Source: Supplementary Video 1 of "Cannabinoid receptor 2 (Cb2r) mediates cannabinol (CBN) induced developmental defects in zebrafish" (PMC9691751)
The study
The authors expose wild-type zebrafish embryos (Tubingen Longfin strain) to cannabinol (CBN), an oxidation product of THC, only during gastrulation (5.25 to 10.75 h after fertilization). They then wash it out and examine body form, heart, motor neurons, hair cells and behaviour later, with or without blockers of the cannabinoid receptors Cb1r and Cb2r.

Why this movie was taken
It is the vehicle control of a set of heart movies; the others show embryos given 3 mg/L CBN, or CBN plus the Cb2r blocker AM630. This embryo received the solvent (methanol, at most 0.4%) without CBN and was filmed at 2 days post fertilization at 10x magnification. It is a single view of the heart region in transmitted light, with no fluorescent marker, so colours are not reporters. No clock, scale bar or labels are visible in the frames supplied; the frame interval is not stated. About half of the 893 frames are duplicates, so playback speed may not be real time.

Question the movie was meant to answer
What do the heart and its beating look like in a vehicle-treated embryo at 2 days, as a reference for the treated embryos?

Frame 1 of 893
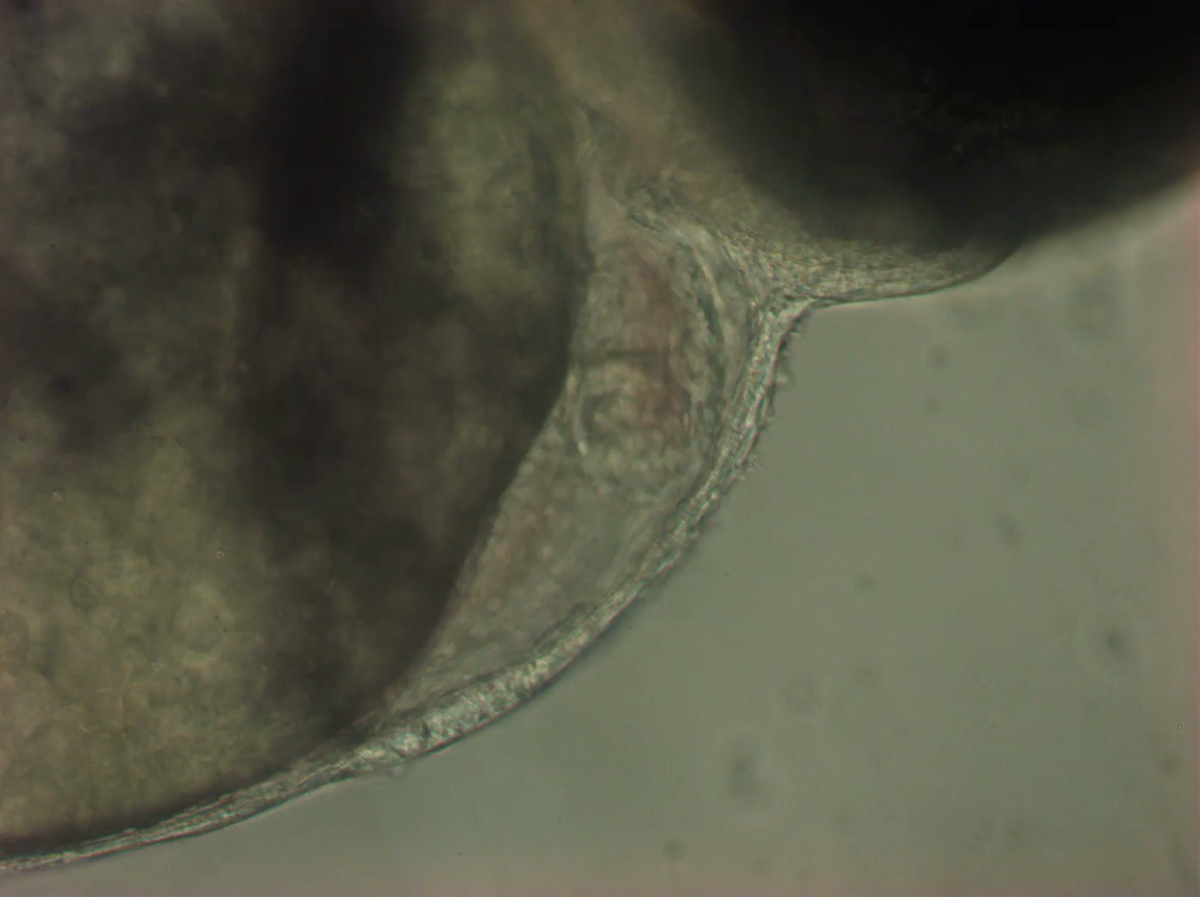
This is the heart of a zebrafish embryo 2 days after fertilization, a looped tube of two chambers squeezed between the opaque yolk and the head, whose dense, pigmented part is probably the eye. At this age, pacemaker cells at the venous pole normally start each beat. The wave crosses the atrium, slows at the atrioventricular canal, then spreads through the ventricle, so blood returning over the yolk is pushed in two steps toward the outflow tract and gill arches. Valves are still immature, and oxygen reaches tissues largely by diffusion, so embryos can survive with poor circulation.

Heart progenitors are allocated and migrate during gastrulation, so a brief cannabinol exposure then could alter heart form or rhythm later. This solvent-only embryo sets the baseline.

Here the heart lies in a narrow pericardial wedge, close to the yolk and the thin body wall, with no obvious fluid swelling. Haemoglobin tints the chamber nearest the head, probably the ventricle, whose curved wall is visible, showing that it holds blood cells. The paler, grainy region extending along the yolk is probably the atrium and venous inflow, though its borders are unclear. One frame cannot reveal beat phase, rate or flow.

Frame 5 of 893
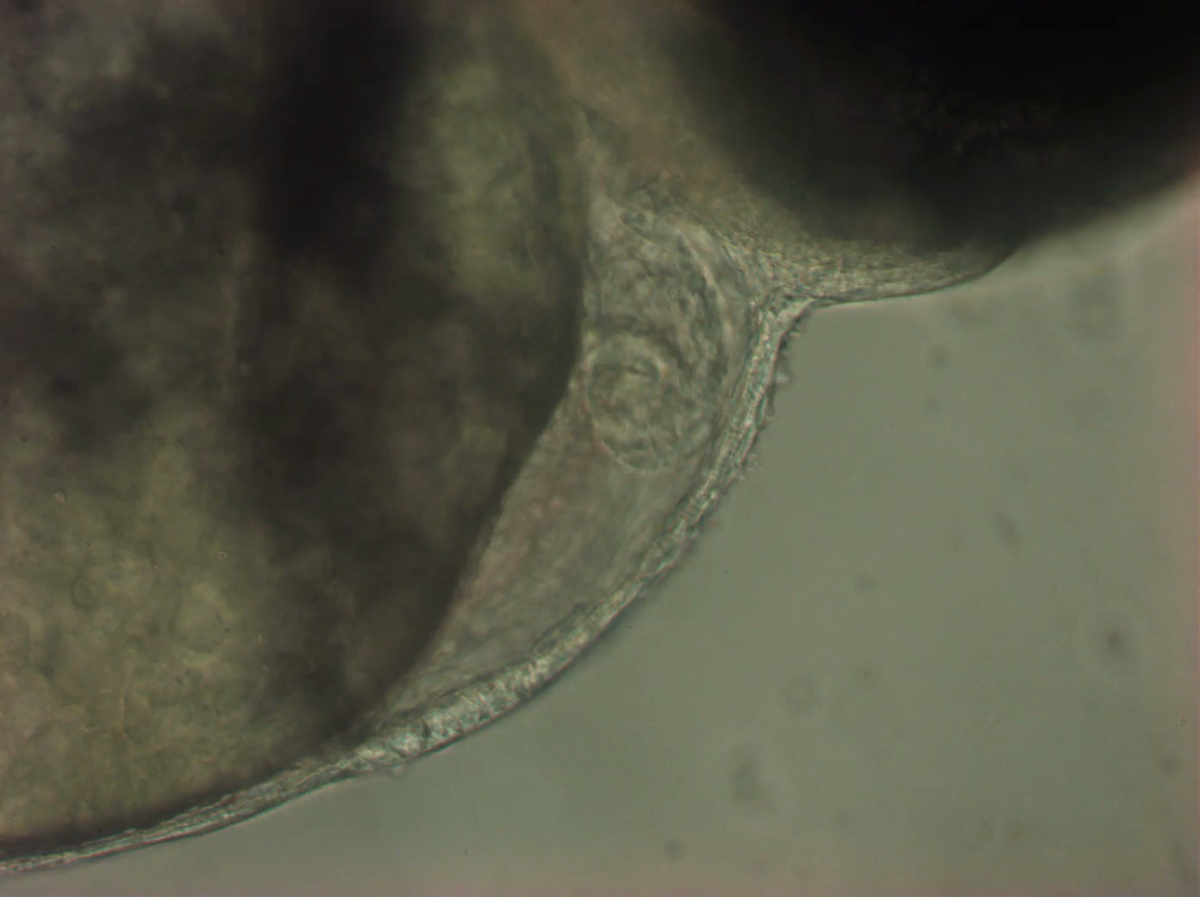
The heart is ejecting blood: the chamber nearest the head, tentatively the ventricle, loses its haemoglobin tint step by step. Its lower part draws in to a compact, sharply outlined ring around a small central slit, probably the narrowed lumen. Because tint loss and wall movement occur together, this fits contraction better than a simple shift of blood cells. The yolk edge and body wall stay in place, so the heart is moving itself.

Underneath, a depolarising wave probably raises calcium in the heart muscle cells. Actomyosin then shortens the thin muscle layer, which squeezes the cardiac jelly and endocardium inward and makes the wall look thicker.

Faint tint persists along the yolk, suggesting that blood remains in the probable atrium or inflow while the other chamber empties, as sequential pumping predicts. Valve closure and flow direction are not resolved, and the heart twisting through focus may exaggerate the ring. A full cycle is needed to confirm chamber identity.

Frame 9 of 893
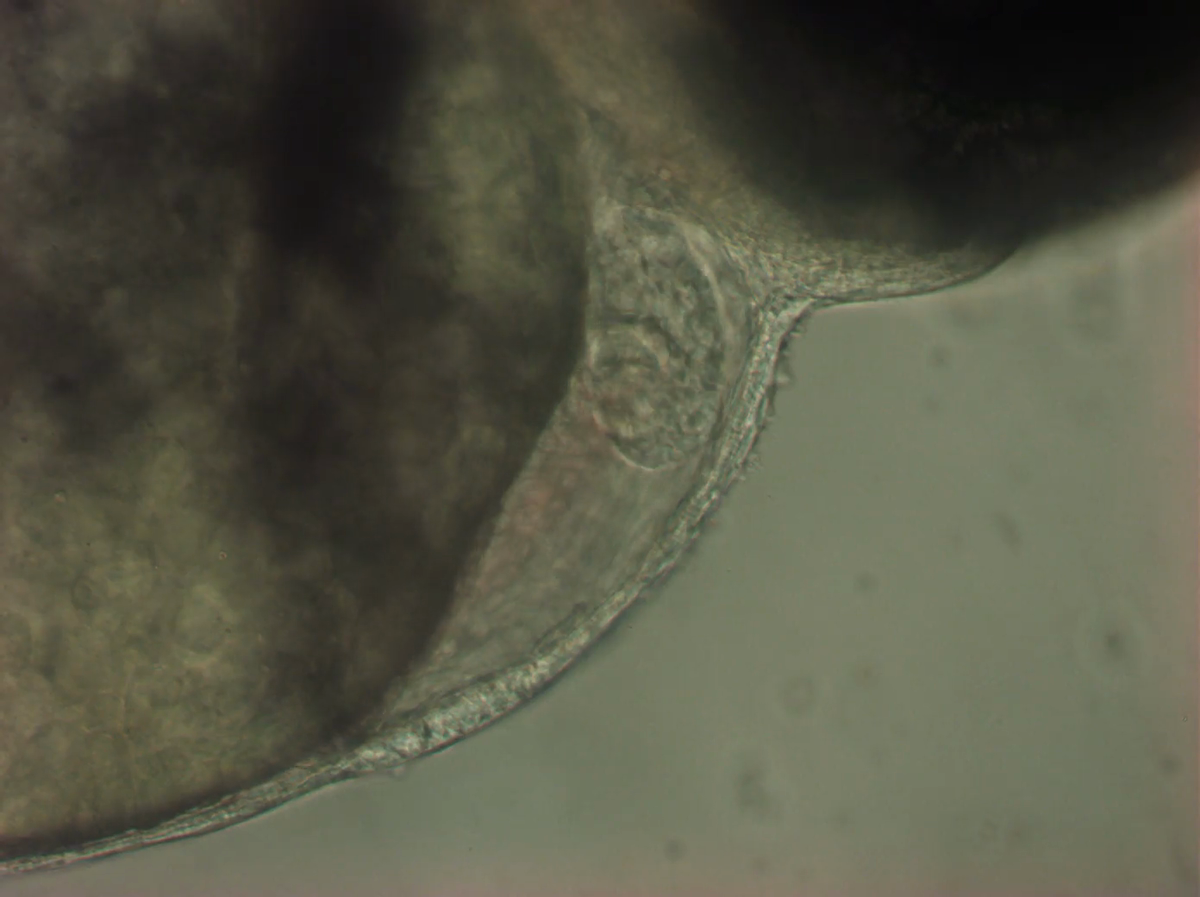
The ventricle appears to be at or just past its emptiest point while blood collects upstream. Its interior stays pale and the haemoglobin tint strengthens along the yolk, first as a faint patch and then reaching up to the ventricle's lower border. This supports the earlier reading of that region as the atrium or venous inflow: returning blood is probably filling it while the ventricle is still nearly empty.

The closed ring does not tighten further. Its yolk-side border becomes less distinct, and the lower ventricle broadens toward the body wall without becoming tinted. Its muscle cells are probably beginning to relax as calcium is pumped back into stores and out of the cells, letting the wall recoil before much blood enters. The heart untwisting through focus could produce a similar change, so the ring may partly be a fold, or the atrioventricular canal seen end-on, rather than only a narrowed lumen. Atrial contraction and valve opening are not yet visible.

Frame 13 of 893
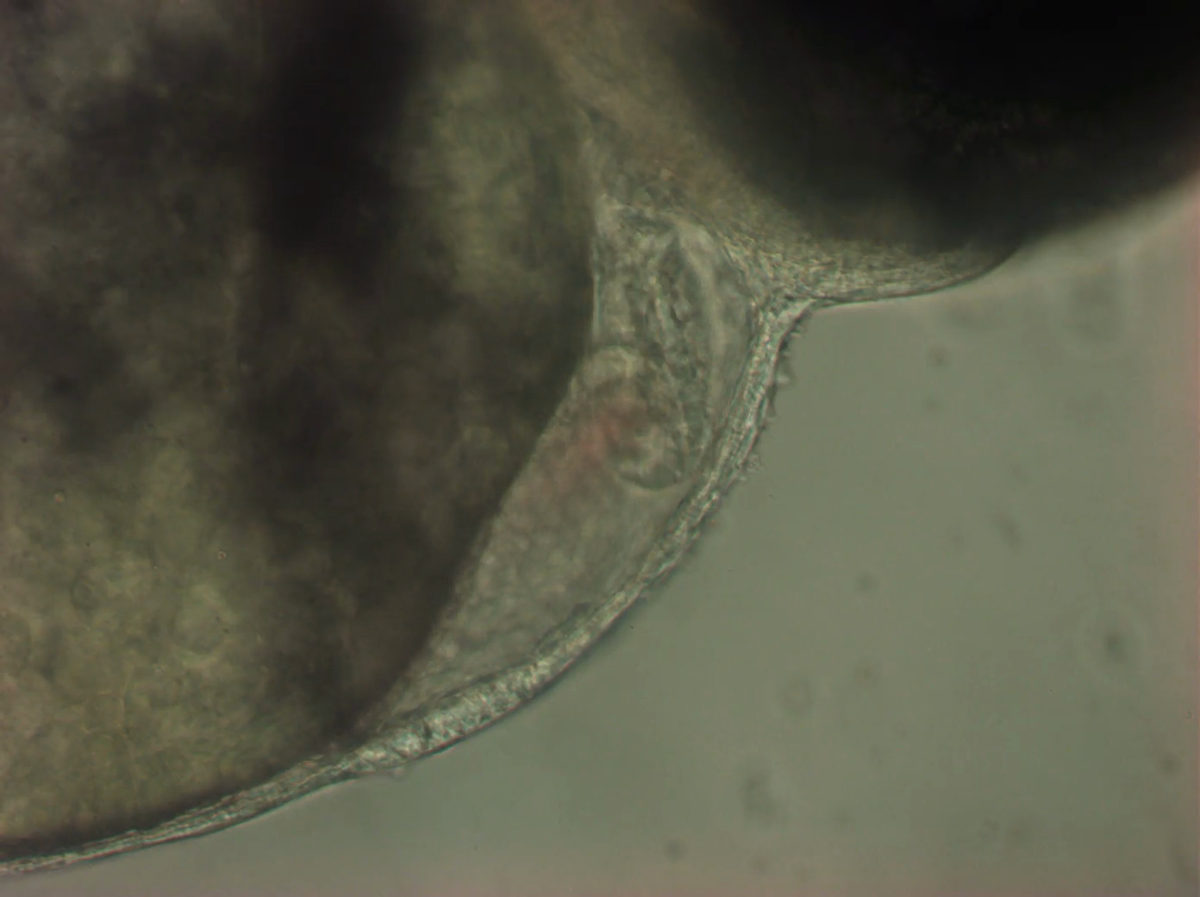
Blood is now moving forward through the heart, from the inflow along the yolk toward the ventricle. The haemoglobin tint first strengthens as a streak along the yolk, then fades at its far end and gathers into a compact patch at the ring, leaving the inflow region paler and grainier. This order suggests atrial contraction: the wave probably starts at the venous pole and drives blood cells toward the atrioventricular canal. Passive filling of the atrium from the sinus venosus could look similar, because the atrial walls are not clearly outlined.

The ring also shifts toward the inflow, as expected if shortening atrial muscle pulls the junction back over incoming blood. That weakens my earlier reading of the ring as the squeezed ventricular lumen; it is more likely the canal or neighbouring chamber wall. The region nearest the head stays pale while a lengthwise fold appears, so the ventricle is changing shape but has not visibly filled.

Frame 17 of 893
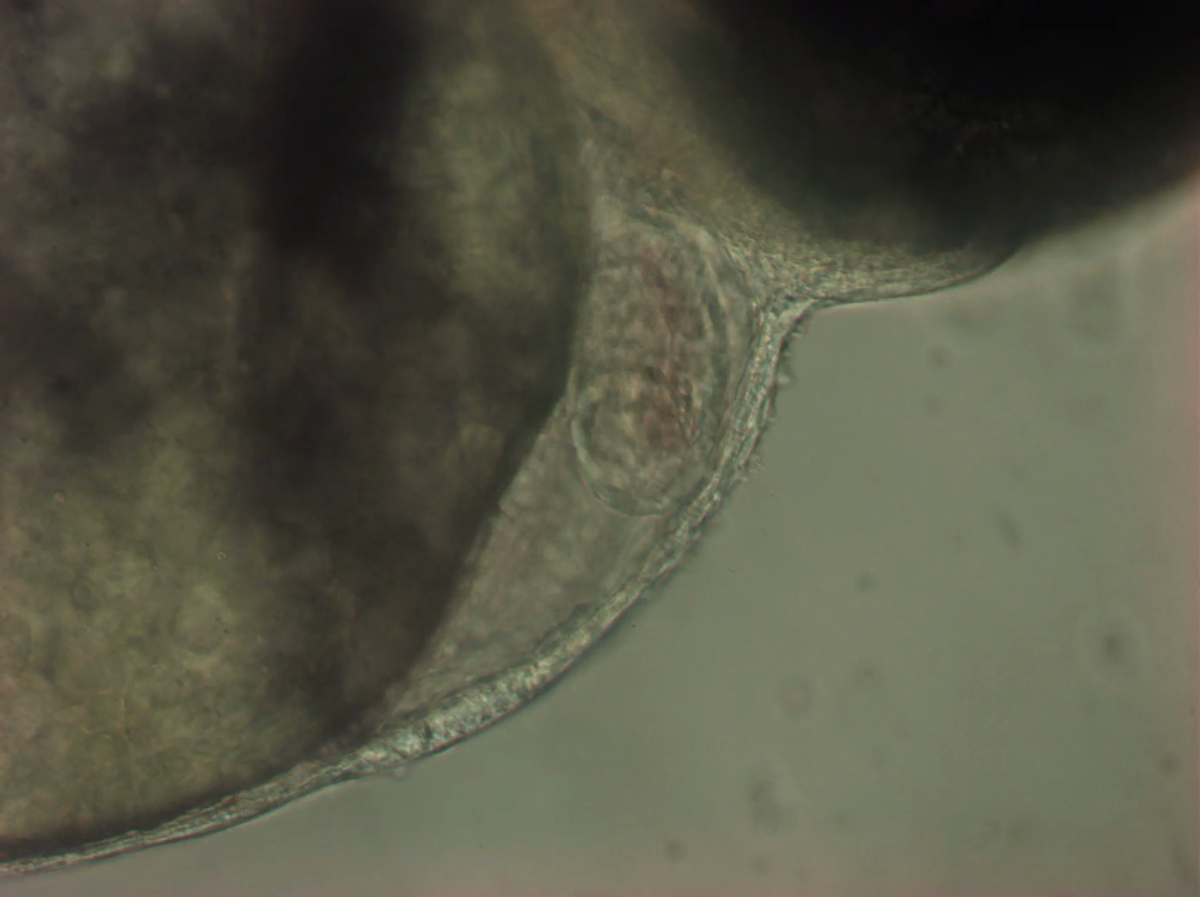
The ventricle has now filled. Blood that had gathered at the ring passes into the previously pale region toward the head, first as a lengthwise streak alongside tint still inside the ring, then as a band down the side nearest the body wall. The fold seen earlier opens out as the whole region becomes a broad oval. The inflow along the yolk is pale as blood crosses, but faint tint is already returning there by the time the ventricle is full, so the atrium probably relaxes and takes in venous blood at once. Filling is faster than the preceding gathering of blood, which fits atrial contraction pushing blood through the canal into a relaxed chamber whose thin muscle yields easily.

The ring widens as blood enters, and its lower border becomes the rounded end of the oval. My last note therefore leaned too far toward the canal: the ring may well be one end of the ventricle, closed in systole and opened by filling. Atrium and ventricle overlapping in this side view remain an alternative. Having emptied and refilled, the heart has nearly completed one beat; no backflow is evident, though valve leaflets are not resolved.

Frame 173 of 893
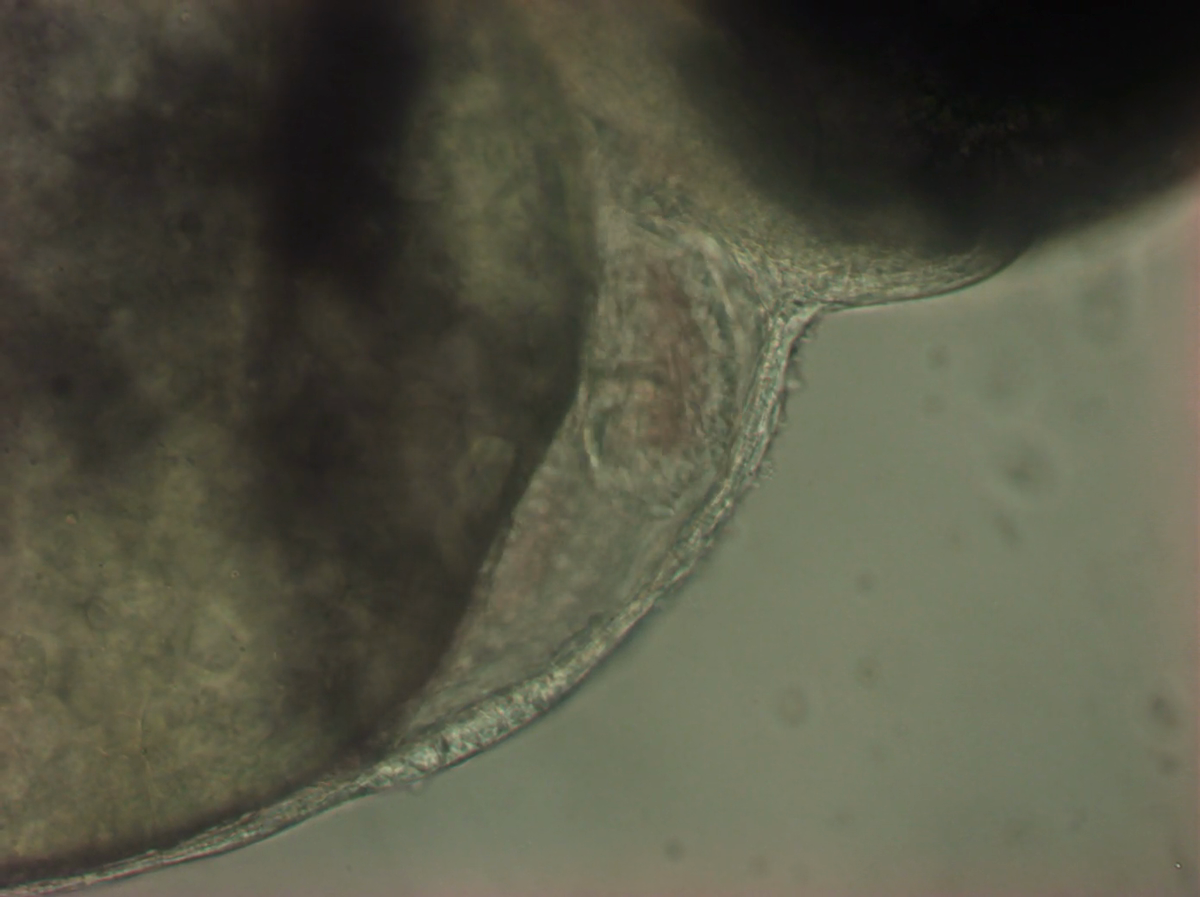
The heart is still pumping in the same two-step order nine beats later, with each atrial emptying followed by one ventricular filling, which fits one-to-one conduction through the atrioventricular canal. The displayed beat spans about 17 frames, close to the first. The beats between are spaced 16 to 18 frames apart except one: around frame 87 the ventricle stays full about three frames longer than usual. A recording stutter is likelier than a true pause, because image quality changes at the same moment.

The atrium fills slowly while the ventricle ejects and stays pale. The blood then gathers quickly on the yolk side of the ring and crosses into the ventricle, which swells into an oval. That position probably marks the canal, and the ring again becoming the oval's rounded end supports it being ventricular wall.

By now ejection seems to be starting: the oval's outline breaks up while faint haemoglobin tint reappears along the yolk. Because that tint appears away from the canal, it is more likely venous return than backflow, although immature valves could leak slightly. The pericardial space remains narrow, with no sign of fluid build-up.

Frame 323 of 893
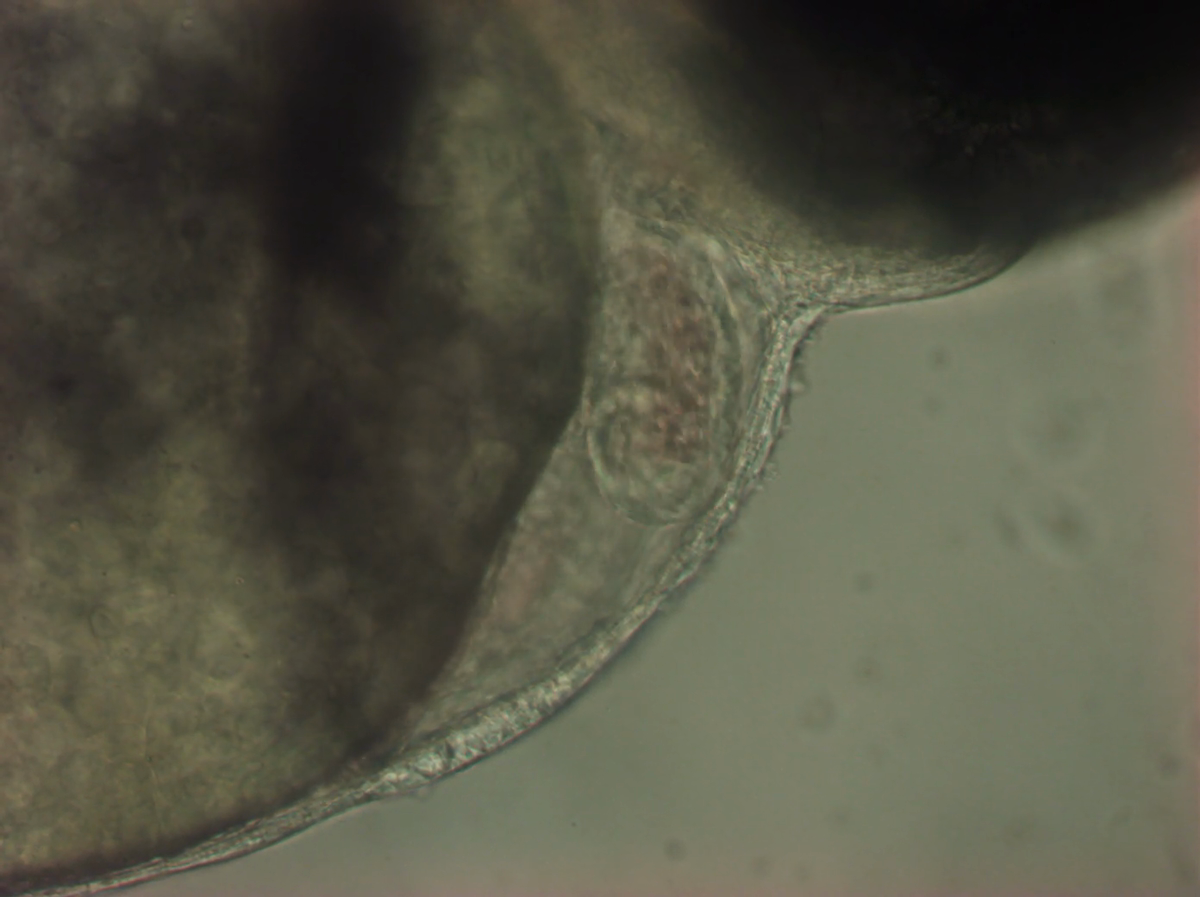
The heart keeps the same pump state many beats later: the beat still takes roughly 16 frames, each atrial emptying still fills the ventricle once, and the pericardial space stays narrow. With no visible dilation, dropped ventricular beat or fluid build-up in this cycle, conduction and pumping look stable.

The ventricle stays pale through most of the cycle, even as blood collects in the atrium, then fills within a few frames as the atrium empties. Atrial contraction therefore seems to supply most of the filling. A flow model built from other zebrafish embryos likewise places forward flow through the canal at atrial systole (PMC3751826), although it does not measure how much blood enters passively.

The ventricle is now full or just beginning to eject. Its oval wall is intact, and its haemoglobin tint looks granular, probably because blood cells slow briefly as filling gives way to ejection and blur less. Tint has already thinned at the yolk side of the rounded end, perhaps where contraction begins near the canal, while faint tint along the yolk suggests the relaxing atrium is refilling.

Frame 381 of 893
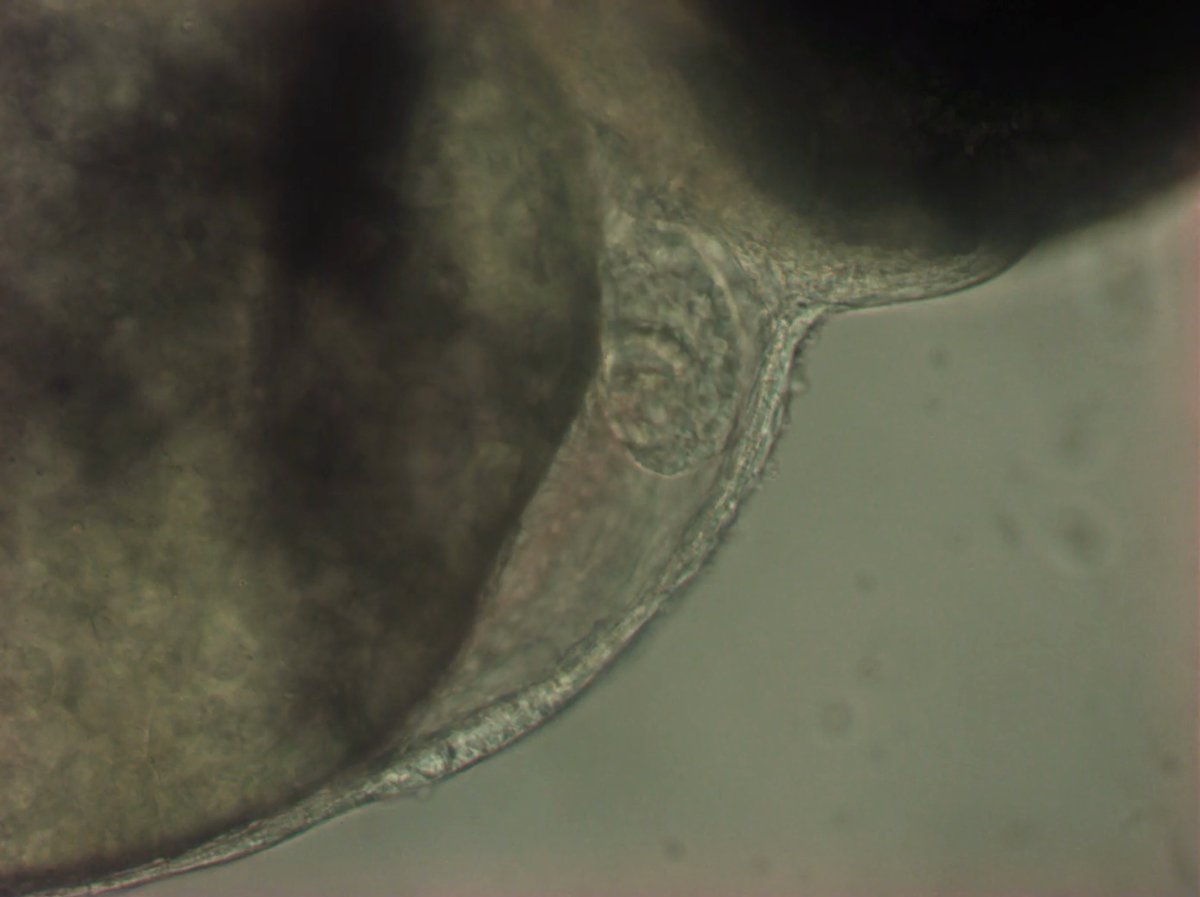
The ventricle is nearly empty and the atrium is loading for the next beat. The beat still spans about 16 frames, and the ventricle is full again about 50 frames after the previous note, as expected for three evenly timed beats of a little under 17 frames.

In the beat just finished, blood clears first from the ventricle's yolk side and lasts longest toward the body wall and head. This supports a contraction wave starting near the canal and sweeping blood to the outflow tract, although chamber curvature could shape the pattern.

Haemoglobin tint starts to return along the yolk before the ventricle's rounded end has drawn far headward, and it strengthens as the end withdraws. Atrial relaxation and venous pressure therefore probably begin the refilling. Because the body wall stays put, the shrinking ventricle may then free space in the tight pericardium and help stretch the atrium further. The ventricular wall now looks compact and cobbled, probably from shortened, bulging muscle cells. It stays pale for over half the beat, so the atrium gets a long filling period before its brief squeeze.

